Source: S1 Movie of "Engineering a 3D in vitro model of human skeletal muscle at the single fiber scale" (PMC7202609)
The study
The authors inject human or mouse myoblasts at high density, in a Matrigel mix, into laminin-coated cylindrical micro-channels (120 µm diameter) inside a polyacrylamide hydrogel of about 15 kPa. After 1 day they switch to differentiation medium, and they study the resulting thread-like 3D constructs, called myobundles, over about 10 days.

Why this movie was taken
It is part of the description of live cultures made from human primary myoblasts of healthy donors. It shows one myobundle without any external stimulation. The text cites it for cultures from day 7 onward; the exact day is not stated. The image is a single greyscale panel that looks like transmitted light, with no fluorescent marker mentioned. The diagonal band is taken to be the myobundle; whether it is still inside its channel is not stated. There are 300 frames; frame interval, playback speed and scale are not given, and no clock or scale bar is visible in the first and last frames.

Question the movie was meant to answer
How does an unstimulated myobundle behave over the recording, and is its behaviour the same along its visible length?

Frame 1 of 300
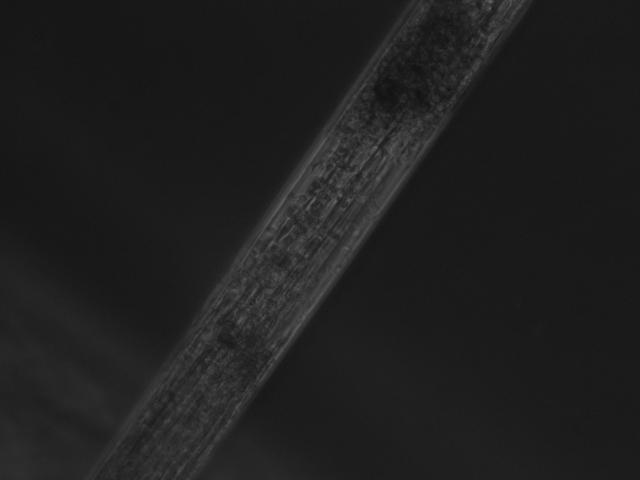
The myobundle is a thread of human muscle built from primary myoblasts packed in Matrigel. After the switch to differentiation medium, myoblasts normally leave the cell cycle, align and fuse into multinucleated myotubes, which then assemble sarcomeres. In mature muscle a motor nerve triggers each twitch: the membrane depolarises, the sarcoplasmic reticulum releases calcium, and myosin pulls on actin until calcium is pumped back. No nerve or stimulus is described here, so any twitching would have to start within the cells; cultured myotubes are known to do this through unstable membrane potential or spontaneous calcium release. The movie asks whether this bundle does so, and whether its whole length acts together.

At this moment the cells have organised along the bundle's axis: long parallel striations, probably myotubes, run along its flanks, most clearly on one side of the middle stretch. The tissue is not uniform. The core there is granular, probably unfused cells, debris or matrix, and a dense, dark mass fills much of the width near one end, with a smaller one further along; these may be cell aggregates or dead material. Such differences could make force uneven along the length. One still frame cannot show whether the fibres are resting or contracting, and sarcomeres are not resolved.

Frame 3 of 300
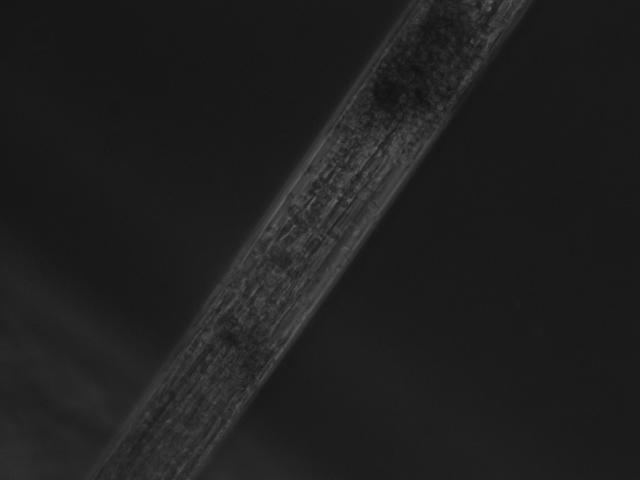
The tissue around the smaller mass is already moving, so the bundle is mechanically active from the first frames. The smaller mass slides toward the large mass by nearly 3% of the bundle's width, most of it in the first frame step, and the striated flank beside it goes the same way. Between the masses, the granular cells and the fork move less, by under 1%, while the fine texture of the core changes. The large mass and the outer edges hold, and so does the bundle's width.

A displacement that is large at one place and absent a short distance away points to local shortening or recoil of some myotubes; a focus shift or drift would affect the whole field. The direction alone cannot say which phase this is: a fibre between the masses could be shortening, or one beyond the smaller mass could be letting go after a contraction that began before the recording. A small cell near the opposite edge also changes appearance abruptly. With no complete shorten-and-relax cycle seen, spontaneous twitching is likely but not yet shown.

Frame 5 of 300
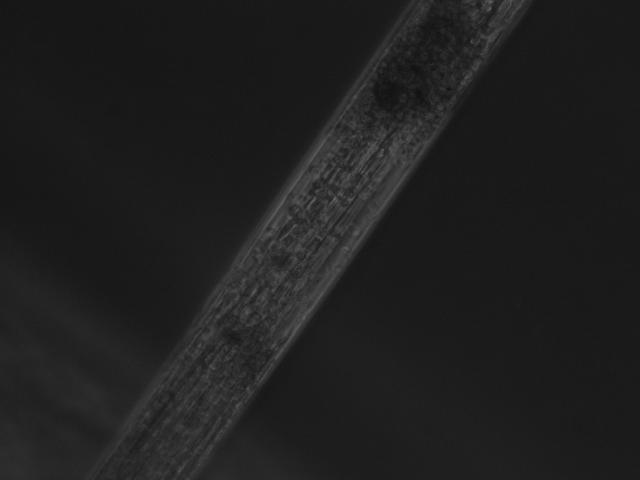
Two movements now overlap, and both carry tissue toward the large mass. Around the smaller mass, the slide continues by another 2.5% of the bundle's width, and the inner part of the striated flank follows by about 1.5%. In the core beside the large mass, a separate and more abrupt shift of about 1.5% begins between frames 3 and 4 and holds at frame 5. The large mass and the outer edges stay still. A focus change could alter the texture, but would not explain such uneven axial displacement.

The sudden shift beside the large mass fits myotubes that have just begun to shorten there, with myosin pulling attached cells and matrix toward that end. The smoother slide further along could be recoil after an earlier contraction, or passive drag. Different timing at two sites would fit fibres activated separately rather than one signal spreading through the whole bundle. No return stroke has been seen in the core yet, so neither a complete twitch nor a rhythm is established.

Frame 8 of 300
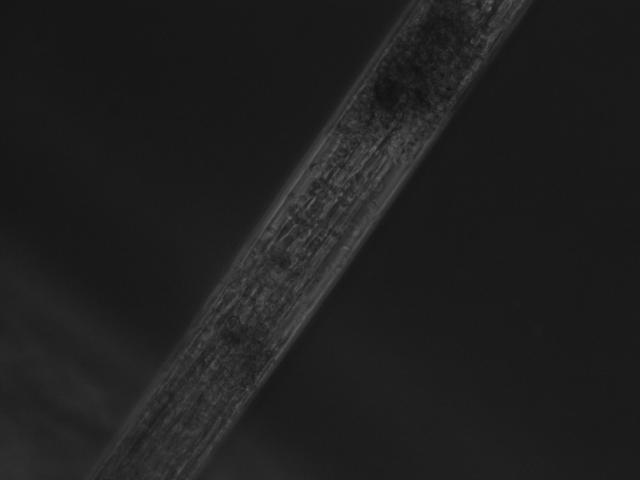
The core beside the large mass now completes a twitch: the cells that had jumped toward the large mass at frame 4 move back by frames 6 to 8, by a little over 1% of the bundle's width, and end close to where they were before. The long dark boundary in this strip changes from a straight line into shorter segments as they return, which suggests that neighbouring cells also tilt through the focal plane. Out and back in about four frames, this is most simply explained by a brief contraction: myosin shortens the fibre, calcium is pumped back, and stretched matrix and attachments pull it out again.

The smaller mass and the inner flank have by now stopped sliding and lie still, about 2% of the width nearer the large mass than at frame 2. They did not reverse with the core, so they are probably not simply dragged by it. The fork and rounded cells move very little, and the outer edges and large mass hold. Without the frame interval, the twitch cannot be matched to normal kinetics.

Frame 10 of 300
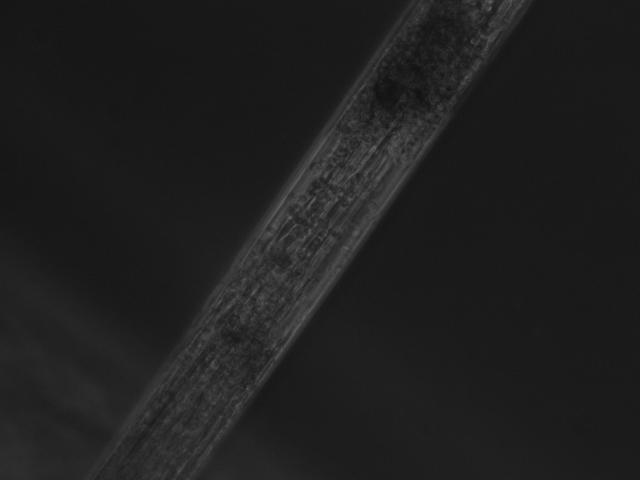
The active tissue is between contractions. The core beside the large mass has returned to about the position it held before its twitch and moves by less than 0.5% of the bundle's width. The smaller mass and the inner flank stay where their slide ended, and the granular clumps, the fork, the large mass and the edges are also nearly still. Only fine texture still changes a little, for instance around the fork, so cells may be settling or tilting slightly.

This is probably the resting state of the core myotubes: calcium is back in the sarcoplasmic reticulum, myosin is detached, and fibre length is set by matrix and attachments. For the region of the smaller mass, a resting state after relaxation also fits best, since a sustained contraction would need continued calcium release and ATP use, but only its next movement can tell. A new rapid shift toward the large mass in the core would show that the twitch repeats.

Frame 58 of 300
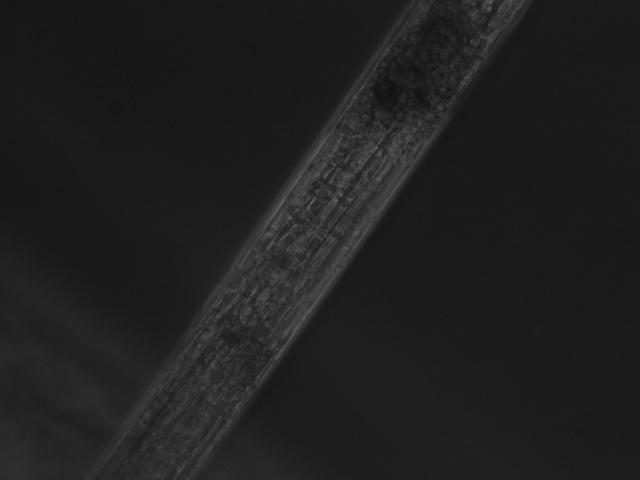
The myobundle is contracting spontaneously, and not as one unit. In the core beside the large mass, myotubes twitch about every nine frames, with onsets at frames 13, 22, 31, 40, 49 and 58; each shift toward the large mass takes one or two frames and holds briefly before recovery. A second, larger movement centres on the smaller mass: near frames 32 and 48 that mass and the inner flank jump about 3% of the bundle's width away from the large mass within two or three frames, then return over about five. In each case the rapid stroke is probably the shortening and the slower one recoil. A third site, the flank beside the large mass, is displaced once, at frames 27 to 31, and a small cell near the opposite edge shifts on its own schedule.

With no nerve or stimulus described, the fibres are probably triggering themselves through unstable membrane potential or spontaneous calcium release; human myobundles from another laboratory also twitch spontaneously (PMC4337710). Different timing at neighbouring places implies separate triggers. The large mass, outer edges and bundle width hold, so force stays local, and quiet regions may be restrained rather than inactive.

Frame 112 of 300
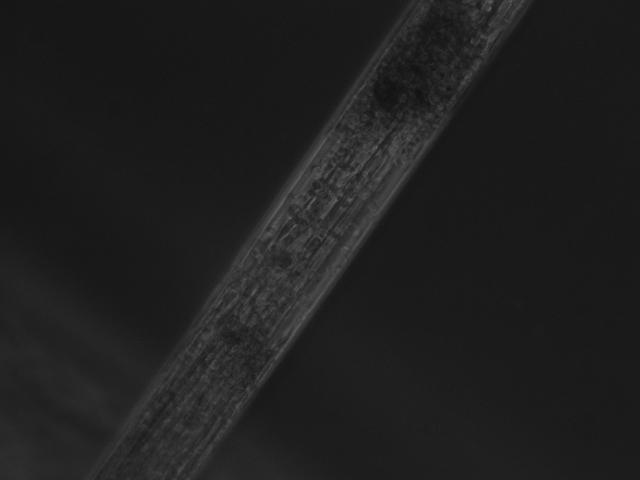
The core myotubes keep their pace while the larger contraction around the smaller mass pauses and then resumes. The core beside the large mass twitches at frames 66, 75, 83, 92, 100 and 109, a cycle of eight or nine frames, and its dark axial boundary changes with each cycle rather than being lastingly remodelled. The smaller mass and the inner flank contract at frame 65, about 17 frames after their previous contraction, but the next full one comes only at frame 107, 42 frames later. In between there is only a weak movement, near frame 83, about a third as large, with the flank beside the smaller mass. At frame 112 this unit is recoiling and the core is at rest.

The core's unbroken rhythm through this gap shows that it neither drives the larger contraction nor depends on it. The second unit probably sits near its firing threshold, so that a small change in membrane potential or calcium loading can make it skip. When it resumes, the stroke is as large as before, nearly 4% of the bundle's width, so the pause did not reflect lost contractile strength. The large mass and outer edges still barely move, with no contracture, detachment or net shortening.

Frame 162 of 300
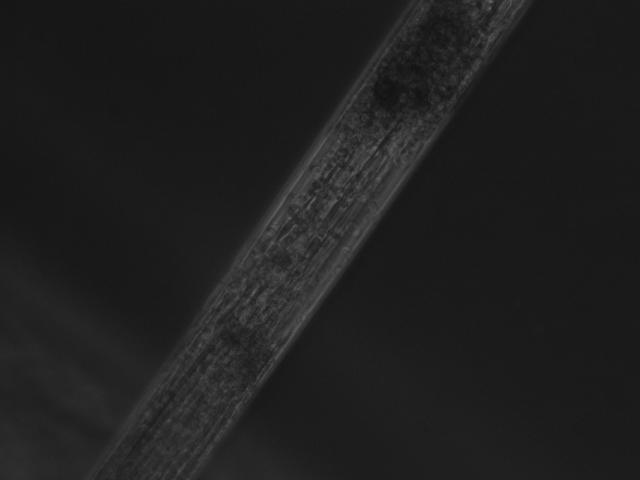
More fibres have joined in, while the core keeps its beat. The core beside the large mass twitches at frames 118, 127, 135, 145 and 154, eight to ten frames apart, and returns each time, with little change in the size of the movement. The larger unit around the smaller mass, steady again, contracts at frames 123, 139 and 157, each time carrying that mass and the inner flank some 4% of the bundle's width away from the large mass; at frame 162 it is recoiling. The flank beside the large mass, quiet since about frame 31, now shifts at frames 146 to 150 and again at 157 to 160, and the small cell near the opposite edge is active at 153 to 159. The flank beside the smaller mass moves from about 149 and again from 160.

These sites start at different times, so several self-triggering myotubes or small groups are more likely than one pacemaker. Steady repetition needs ATP for myosin cycling and calcium pumping, so the fibres are probably well supplied, with no visible tiring. The large mass, outer edges and bundle width are unchanged.

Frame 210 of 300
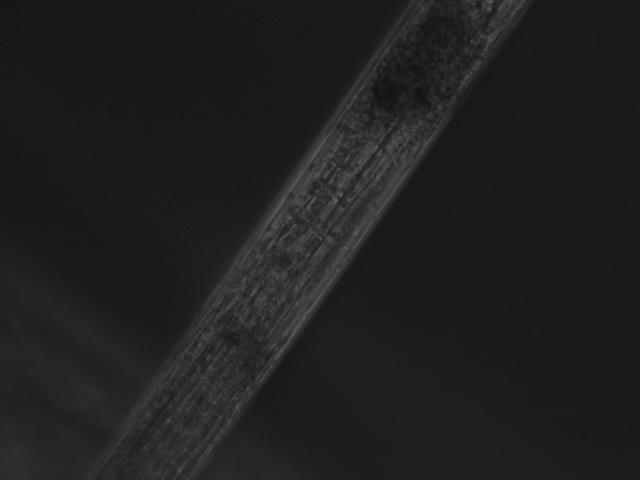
Three local contractions overlap at this moment, which explains why the bundle looks different from one core cycle earlier. The core beside the large mass has just shortened, from frame 208. The unit around the smaller mass contracted at frame 205, one of its largest strokes so far at nearly 5% of the bundle's width, and is now relaxing back toward the large mass. The flank beside the large mass has been displaced since frame 206: its fine axial lines are lost and the rounded cells there become distinct, while the outer edge and the large mass hold, so a whole-field focus change is unlikely.

Over the preceding frames the core kept its eight- to ten-frame cycle, from 164 to 208, while the larger unit fired at 171, 191 and 205 with intervals of 14 to 20 frames. The appearance therefore varies because separate rhythms drift in and out of step, not because the core's timing has failed. The flank site was also active at 167 to 172, about ten frames after its previous episode, so it tends to fire in short bursts; its own fibres are probably contracting. The bundle has neither torn, narrowed nor gone into sustained contracture.

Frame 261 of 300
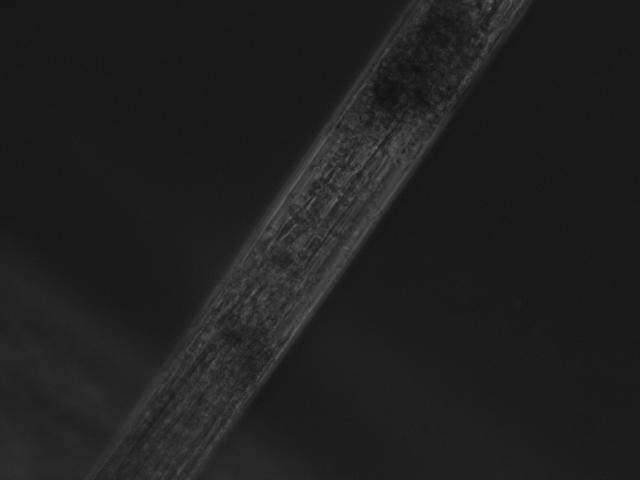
Frame 261 falls in a quiet moment between contractions, with the tissue back near its resting arrangement. The core myotubes finished a twitch at about frame 256 after contractions at 217, 226, 234, 244 and 252, so their eight- to ten-frame cycle continues late in the recording. The unit around the smaller mass contracted at 221, 235 and 252 and has relaxed. Its strokes varied, from nearly 6% of the bundle's width at 221 to about 4% at the next two, which shows variation but no clear weakening.

The flank beside the large mass regained its fine lines by about frame 214 and has stayed quiet, so its earlier change was a reversible contraction phase rather than remodelling. The flank beside the smaller mass was active at about 238 to 245 and 253 to 258. Because these flank episodes do not follow each core twitch, passive dragging by the core cannot explain them; mechanical coupling may still spread each contraction to its neighbours. The masses return each time, and bundle width and edges are unchanged. Only calcium or voltage imaging could show whether the still regions are electrically silent or simply restrained.

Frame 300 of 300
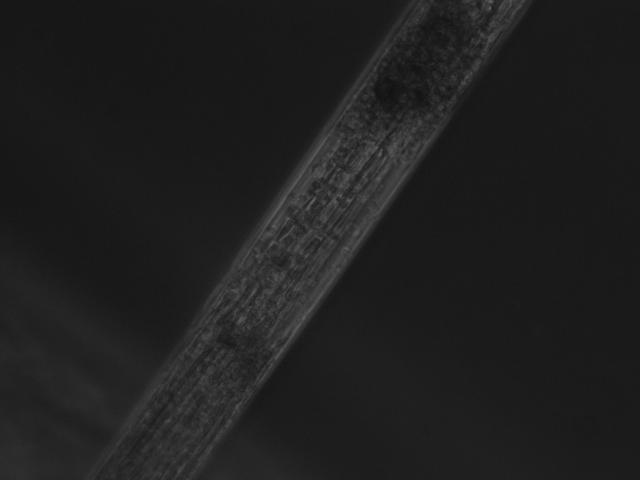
The recording ends with both main units contracted. The core beside the large mass began a twitch at frame 298, after others at 262, 271, 280 and 289, and the unit around the smaller mass began one at 297, after 267 and 282. Between frames 296 and 300 the smaller mass moves about 4.5% of the bundle's width away from the large mass, the inner flank by nearly 3%, and the fork and small dark clump by about 1%, while the large mass and outer edges stay still. The flank beside the large mass fired a burst of three episodes, at about 273, 283 and 294.

Unstimulated, this myobundle therefore moves spontaneously but unevenly: fast and slightly in the core beside the large mass, more slowly and most strongly around the smaller mass, irregularly in parts of the flank, and hardly at its edges or large mass. Probably several self-triggering myotubes or groups pull against matrix and neighbours that restore them each time. Each of the two main units keeps its own pace, and neither shows weakening. Whether the still regions lack contractile myotubes, are not being triggered, or are simply held too firmly to shorten remains unresolved.

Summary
The myobundle is aligned human muscle tissue, probably fused myotubes with granular cells and matrix. It twitches without any described nerve or stimulus, as other human myobundles do (PMC4337710). Probably, unstable membrane potential or spontaneous calcium release triggers myosin-driven shortening, and calcium reuptake and elastic recoil then restore the fibres.

Two main units contract. The core beside the large mass makes a small, fast movement toward that mass, 1 to 2% of the bundle's width, every nine frames (range 8 to 10), 34 times from frame 3 to 298. A slower, larger unit carries the smaller mass and the inner flank 3 to 6% of the width away from the large mass. It is relaxing when the recording opens, then contracts at frames 32, 48 and 65, pauses until 107, and continues every 14 to 21 frames, about 16 on average. Its displacement fades beyond the smaller mass, so its fibres probably shorten there.

Parts of the flank fire in short bursts of their own, and a small cell near the opposite edge shifts irregularly. The outer edges, the large mass and the bundle's width barely change, with no tearing or sustained contracture.

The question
The movie answers this clearly for movement. The unstimulated bundle moves repeatedly and reversibly throughout, most plausibly by spontaneous contraction. Frames 3 to 8 show one complete core twitch, and frames 30 to 37 show one larger contraction around the smaller mass.

Behaviour is not the same along the length. The region beside the large mass follows the fast rhythm, the region around the smaller mass mainly the slow one; the large mass is almost still, and axial movement fades within about one bundle width beyond the smaller mass. It also differs across the width, so the bundle does not act as one unit. Still regions could be inactive or restrained. Rates in seconds and forces cannot be given.

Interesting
1. Core and slower unit keep separate rhythms although they overlap in space: the slow contractions start at no preferred phase of the fast cycle. This suggests at least two independently triggered myotubes or groups with little effective electrical coupling. In nerve-free rat cultures, by contrast, some myotubes fired together and appeared electrically connected (PMC5095645). I am confident about the rhythms, less about their origin. Calcium or voltage imaging of both, with a gap-junction blocker if they show any coupling, would test it.

2. The slower unit pauses from frame 65 to 107, with only a weak movement near 83, then resumes at full size, while the core does not change pace. A fibre near its firing threshold could behave this way. I am confident of the pause, because the same tissue stayed trackable, but not of its cause. Longer recordings with calcium imaging, and slight changes in extracellular potassium, could test excitability.

3. The core keeps its pace over 34 contractions and the slower strokes do not shrink, suggesting adequate ATP supply and calcium clearance. I am confident of pacing and of the absence of obvious decline, but displacement is not force. Force measurement over hours, with sodium-channel block or ryanodine-receptor inhibition, would test endurance and separate membrane from store-driven pacing.

